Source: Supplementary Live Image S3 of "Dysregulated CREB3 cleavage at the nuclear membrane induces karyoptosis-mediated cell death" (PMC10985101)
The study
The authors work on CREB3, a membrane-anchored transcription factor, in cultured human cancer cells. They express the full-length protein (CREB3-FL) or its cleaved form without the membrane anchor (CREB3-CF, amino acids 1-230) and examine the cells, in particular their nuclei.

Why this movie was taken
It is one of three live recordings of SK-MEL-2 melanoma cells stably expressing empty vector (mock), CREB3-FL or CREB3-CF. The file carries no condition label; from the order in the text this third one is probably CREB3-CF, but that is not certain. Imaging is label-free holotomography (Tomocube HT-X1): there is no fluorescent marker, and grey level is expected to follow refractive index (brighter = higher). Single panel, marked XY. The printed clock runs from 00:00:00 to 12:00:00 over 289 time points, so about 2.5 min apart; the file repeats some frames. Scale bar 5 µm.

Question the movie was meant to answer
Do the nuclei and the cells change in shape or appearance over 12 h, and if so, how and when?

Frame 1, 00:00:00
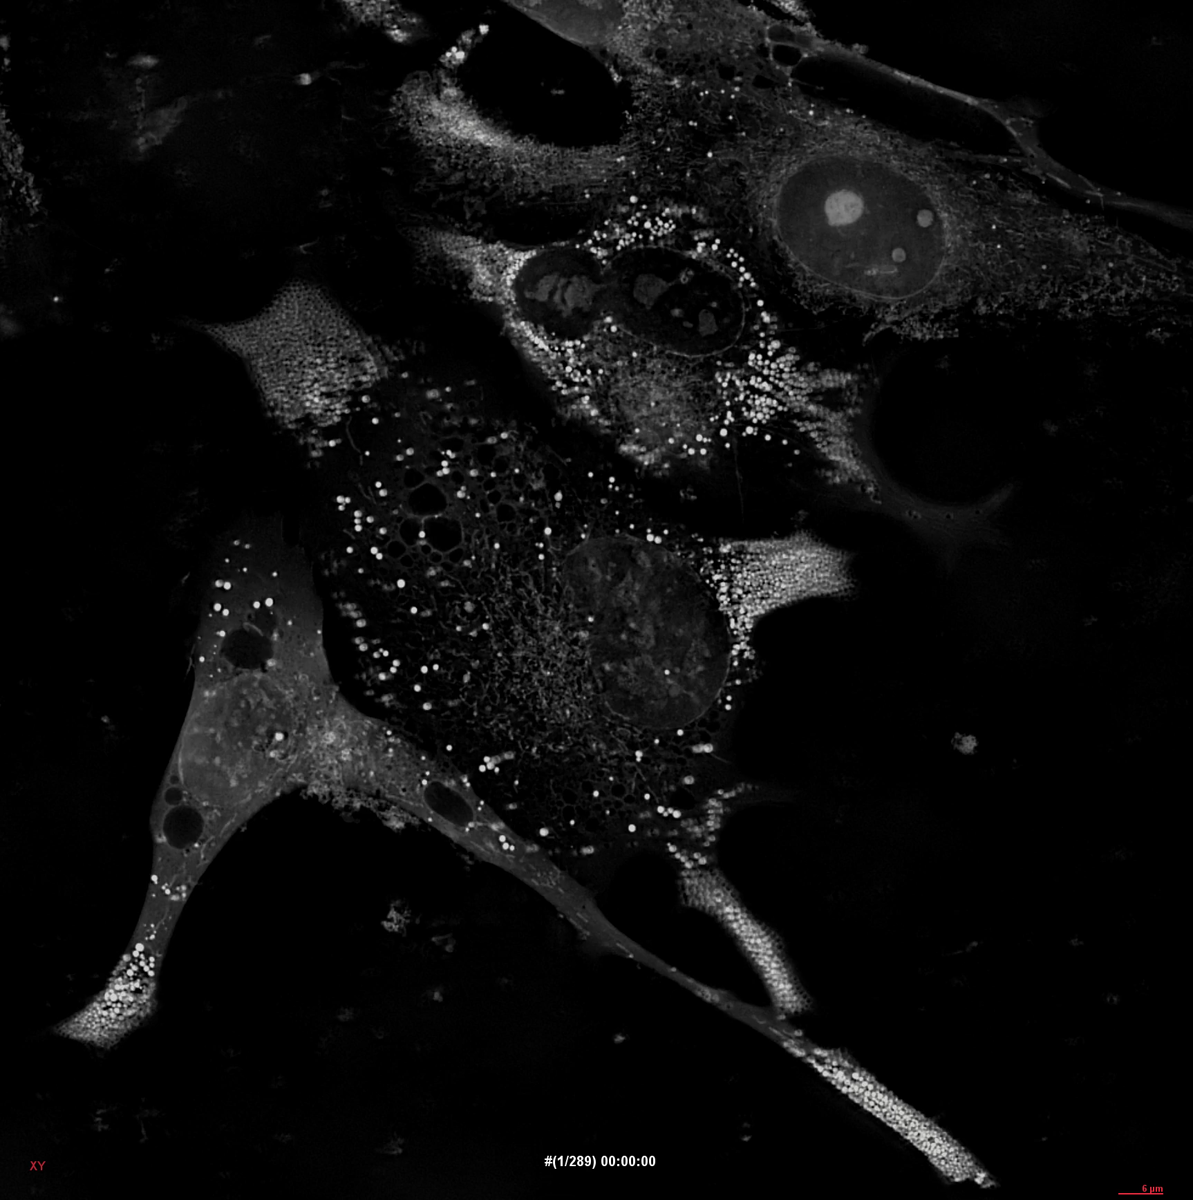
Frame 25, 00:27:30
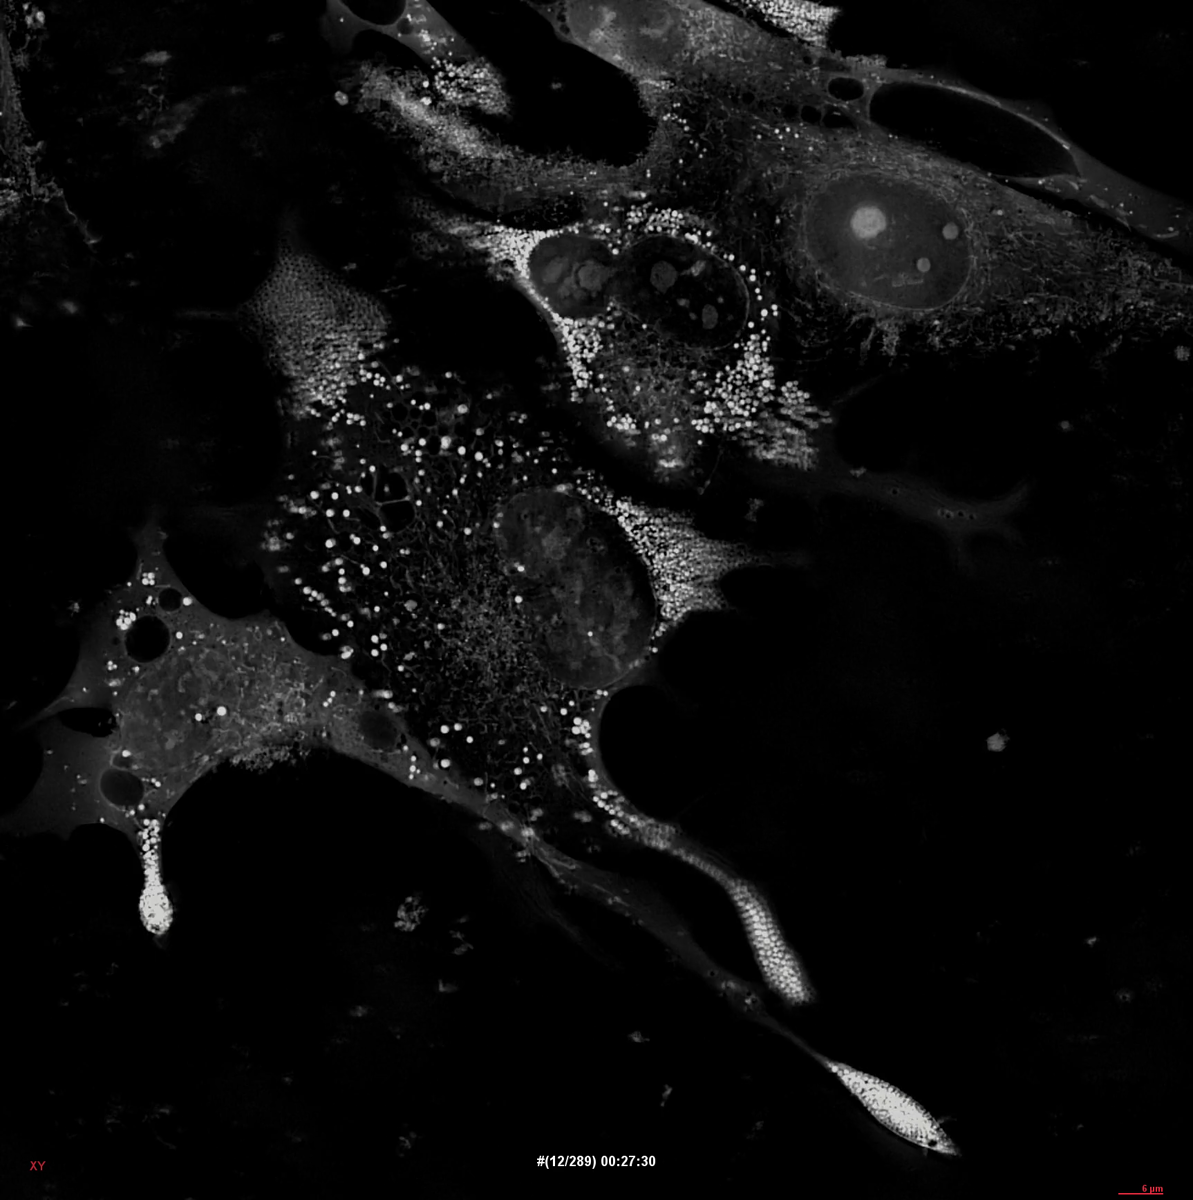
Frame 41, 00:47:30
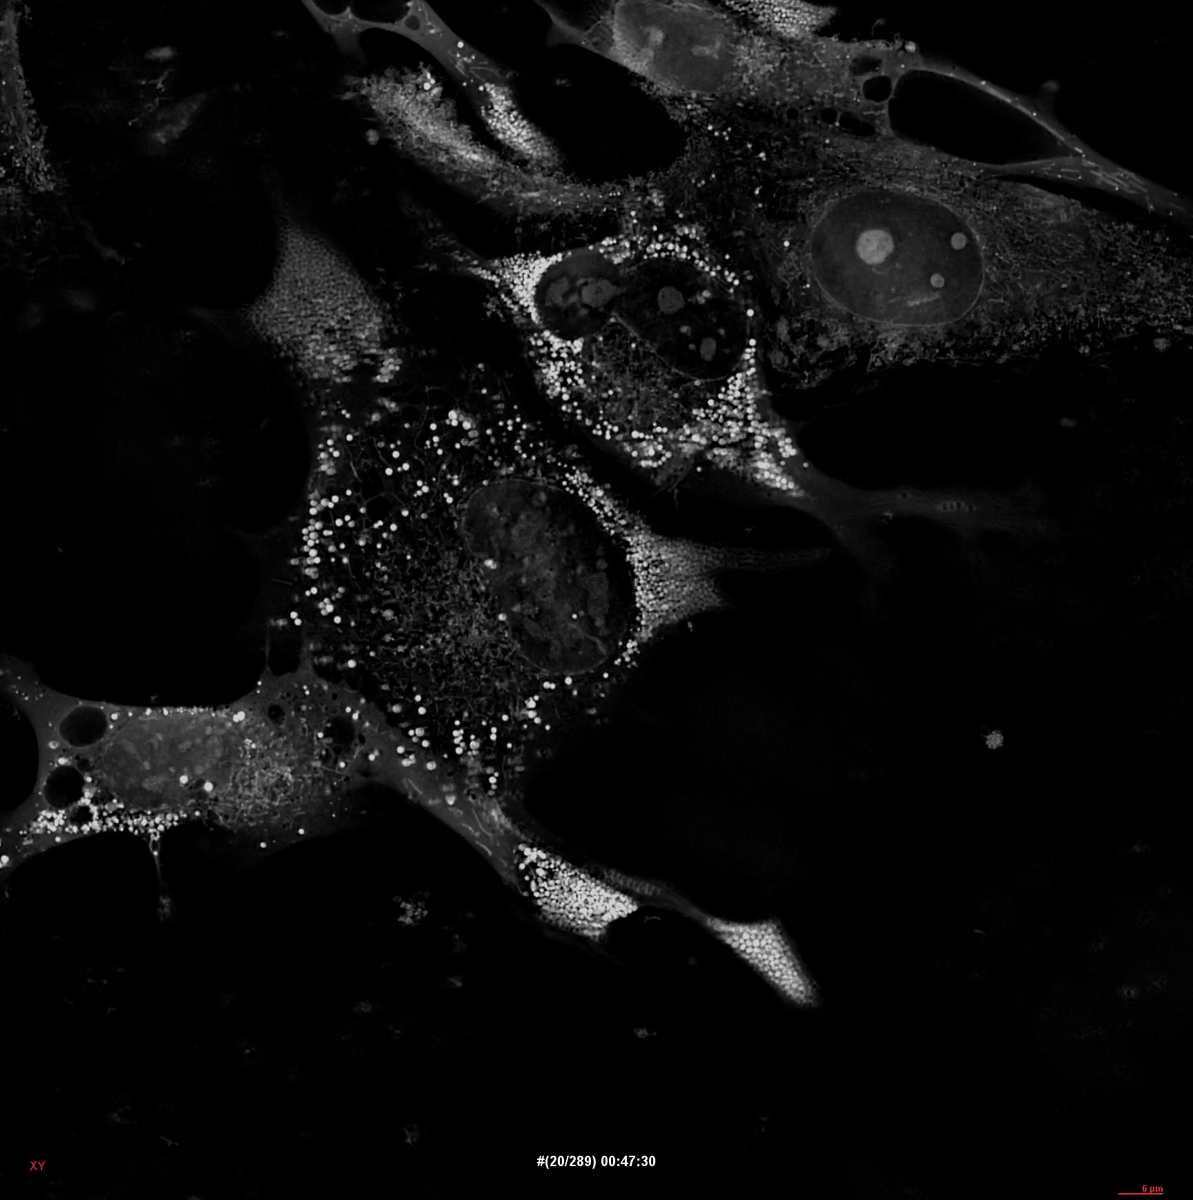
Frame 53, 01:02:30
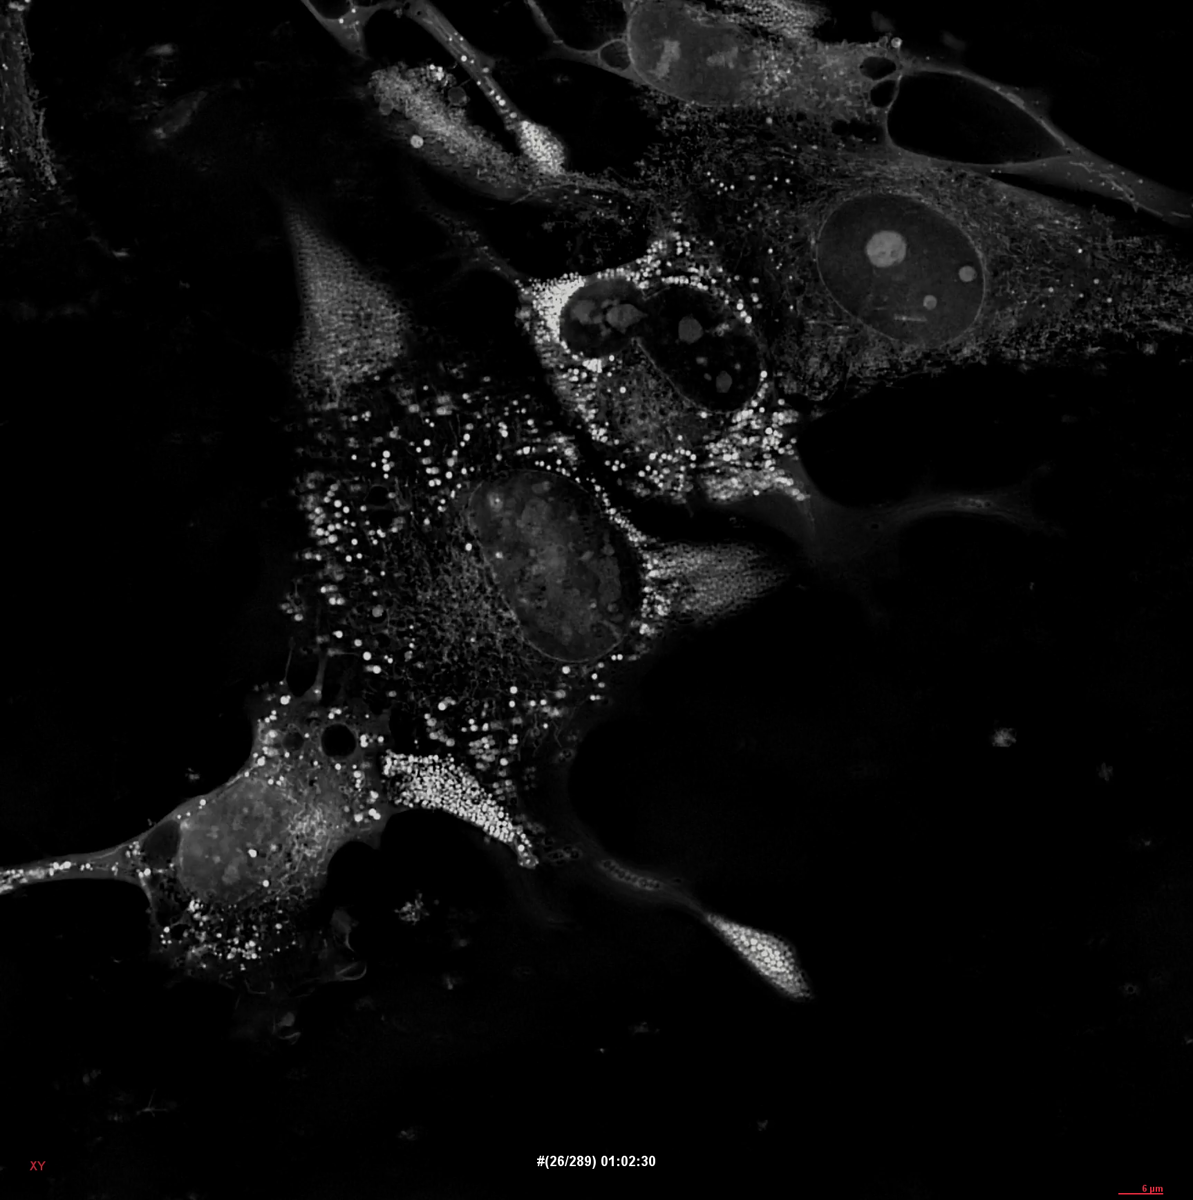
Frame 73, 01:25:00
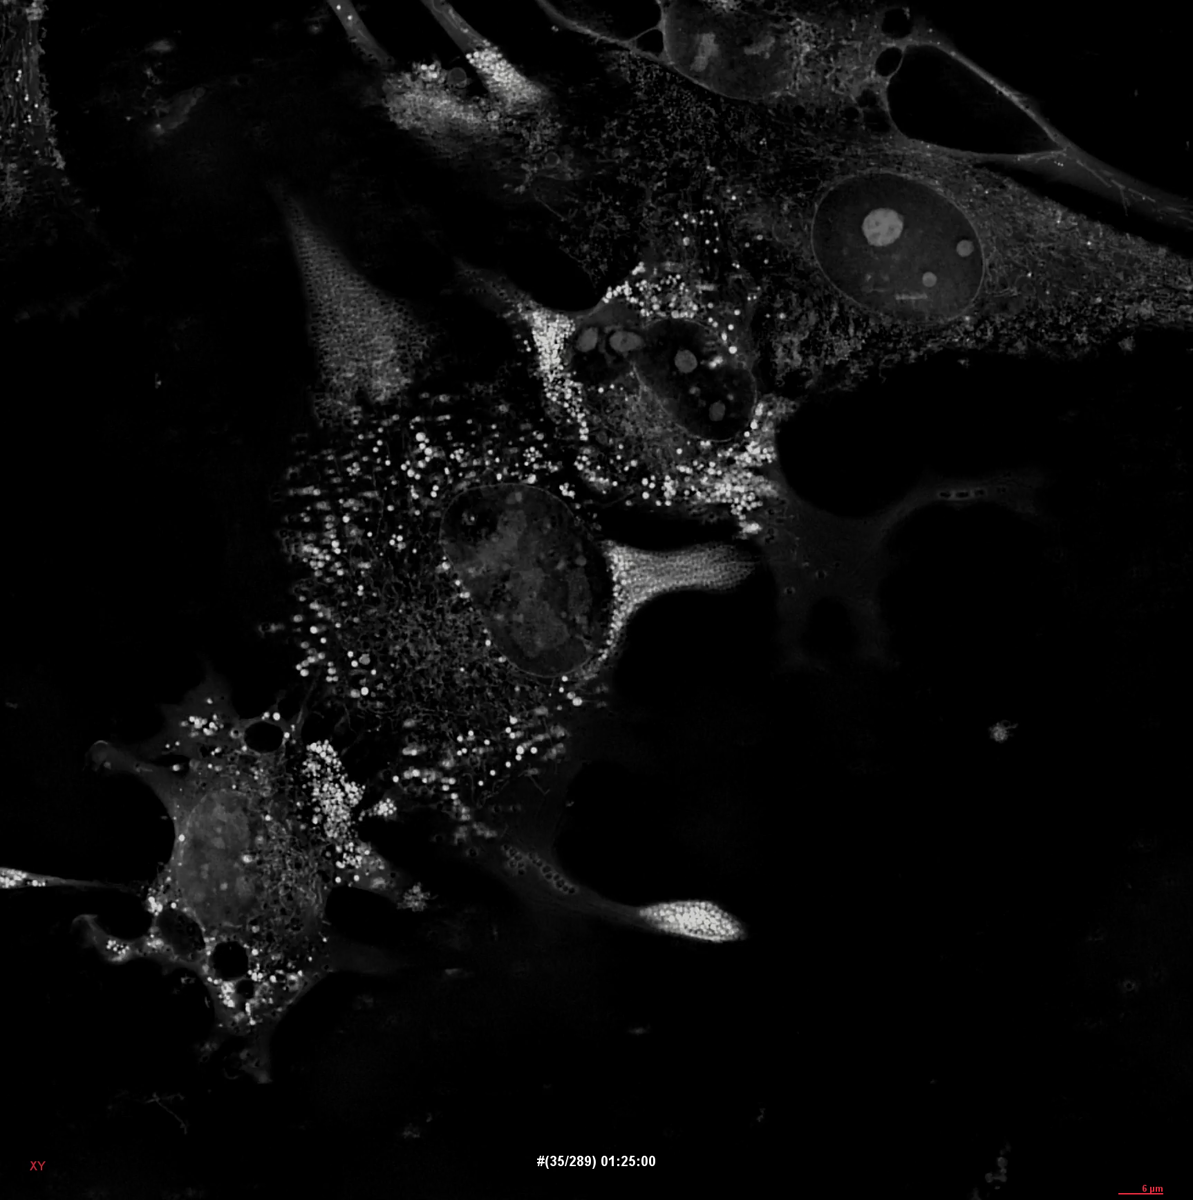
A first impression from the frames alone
The two cells that die are the two with unusual nuclei from the start. Seen: from 00:00 the central cell has a broad, patchy nucleus without compact round nucleoli, and the two-lobed cell has two abutting nuclear profiles. Only these two lyse (05:07 and 09:50). The cells with a single smooth oval nucleus (upper-right, upper-left, lower-left when in focus) stay intact while in view. Inference: a pre-existing state such as polyploidy, failed division or nuclear damage may mark cells for later death, so the decisive event could precede the recording. It is two of two against none of about three, so coincidence is possible.

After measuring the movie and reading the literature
Both dying cells had odd nuclei beforehand
In one 12-hour label-free movie, the 2 melanoma cells that burst (of 6 scored) already had abnormal nuclei hours earlier, but the one survivor followed to the end also has a mottled nucleus, so the movie cannot show that nuclear shape predicts death.

The tests needed to show that nuclear form predicts death cannot be run here: there is one CREB3-CF field, two deaths, and no DNA, lamin or division record. The test that could be run, whether survivors in the same field have regular nuclei, came out against the claim. The only survivor followed for twelve hours, the lower-left cell, has a mottled nucleus without a compact large nucleolus. Upper-right and upper-left cells are regular but only partly followed, and a top-middle cell with irregular nucleoli leaves early. Of six scored cells, two of four atypical ones lyse and none of two typical ones, an arrangement expected by chance 30-40% of the time.

What is seen is narrower: two of two lysing cells had unusual nuclei hours beforehand. The central nucleus is the largest of 16 outlined, about 327 µm² against 79-256 µm², patchy and without the compact nucleoli of most others. Its rim and patchiness persist for three and a half hours, against mitosis or a momentary focus effect. The cell then retracts, blebs, rounds up and loses its contents at about 05:07. The second cell has two nuclei, necked together at first and apart by 08:30, and collapses by about 09:52. Its summed nuclear area, 220 µm², is not above the single-nucleus range, and the bright-to-dark ratio does not separate dying from surviving cells.

Neither the mock nor the CREB3-FL movie shows comparable lysis on sampled frames, so neither tests prediction. One irregular FL nucleus survives throughout.

The best explanation is base rate: the paper scores about 82% of CREB3-CF cells as abnormal, so most cells that die will be. A raised risk from polyploidy or failed division is possible and untested. Death in multinucleated cells is known, whereas blebs did not usefully predict rupture in lamin-deficient fibroblasts.

The useful by-product is about one cell. The source paper, the nearest known work, shows this central cell in Fig. 3e and calls its first frame normal nuclear morphology. That panel matches the movie at roughly 03:20, and the nucleus was already mottled at time zero. In the passages read, the binucleate neighbour's death is not discussed. For this one cell, the described sequence from normal nucleus to explosion is therefore doubtful. Blind scoring of starting nuclei and fate across many fields would be needed for anything wider.

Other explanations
(a) A pre-existing state (polyploidy, failed division or nuclear damage) raises the risk of lysis. For: both extreme nuclei die; atypia precedes death by hours. Against: atypical survivor, atypical FL survivor, summed area of the binucleate cell not enlarged, no DNA or lamin marker. About 25%.
(b) Cells already sick or senescent, nuclear form only one sign. For: both are granule-rich with dim cytosol, and the paper reports CF-induced senescence. Against: the lower-left survivor is also granule-rich and vacuolated. About 10%; overlaps (a).
(c) Focus: mottling is a grazing section. Against: rim and mottling persist over 3.5 h. Could still affect the thick lower-left nucleus, which would weaken the main counterexample. About 3% for the central cell.
(d) Death in mitosis. Against: rim present into retraction, no chromosome plate seen. About 2%.

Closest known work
Nearest opened: PMC10985101 (source): abnormal nuclei and lysis under CREB3-CF, and the same central cell, but called initially normal and with no fate by starting nucleus in the parts read. What is left as new: in this one movie, 2 of 2 lysing cells were atypical beforehand, including the paper's own example. PMC6274067 (review, opened by passages): apoptotic and necrotic traits reported in multinucleated cells after mitotic slippage; same idea, drug-treated cells. PMC10614354 (opened by passages): death scored by DNA content in polyploid NIH/3T3-derived cells, with nuclear number recorded; population level, no CREB3. PMC7529418 (opened by passages): in lamin-deficient MEFs nuclear blebs were 'not a useful predictor' of rupture; speaks against the general claim, different endpoint. PMC12652670 (CREB3/karyoptosis review, queried, no match for my words). PMC13303863 (abstract only).

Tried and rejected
Tests the predictive claim needs: (1) fate by starting nuclear class in many CF fields, scored blind: cannot be run, one CF field. (2) DNA content, lamin and division history: cannot be run, label-free movie starting after the nuclei formed. (3) Atypical nuclei followed in controls: tried, no comparable deaths and one atypical FL survivor, against the claim. (4) Survivors all typical in the same field: run, came out against. Rejected: focus artefact for the central nucleus and mitotic death. Bright/dark ratio fails to separate classes; solidity flags survivors too. Limits: hand-placed, unblinded ellipses in one optical section, some slightly offset or cropped, and not all at time zero. Literature searches for fate by nuclear class under CREB3 found none.

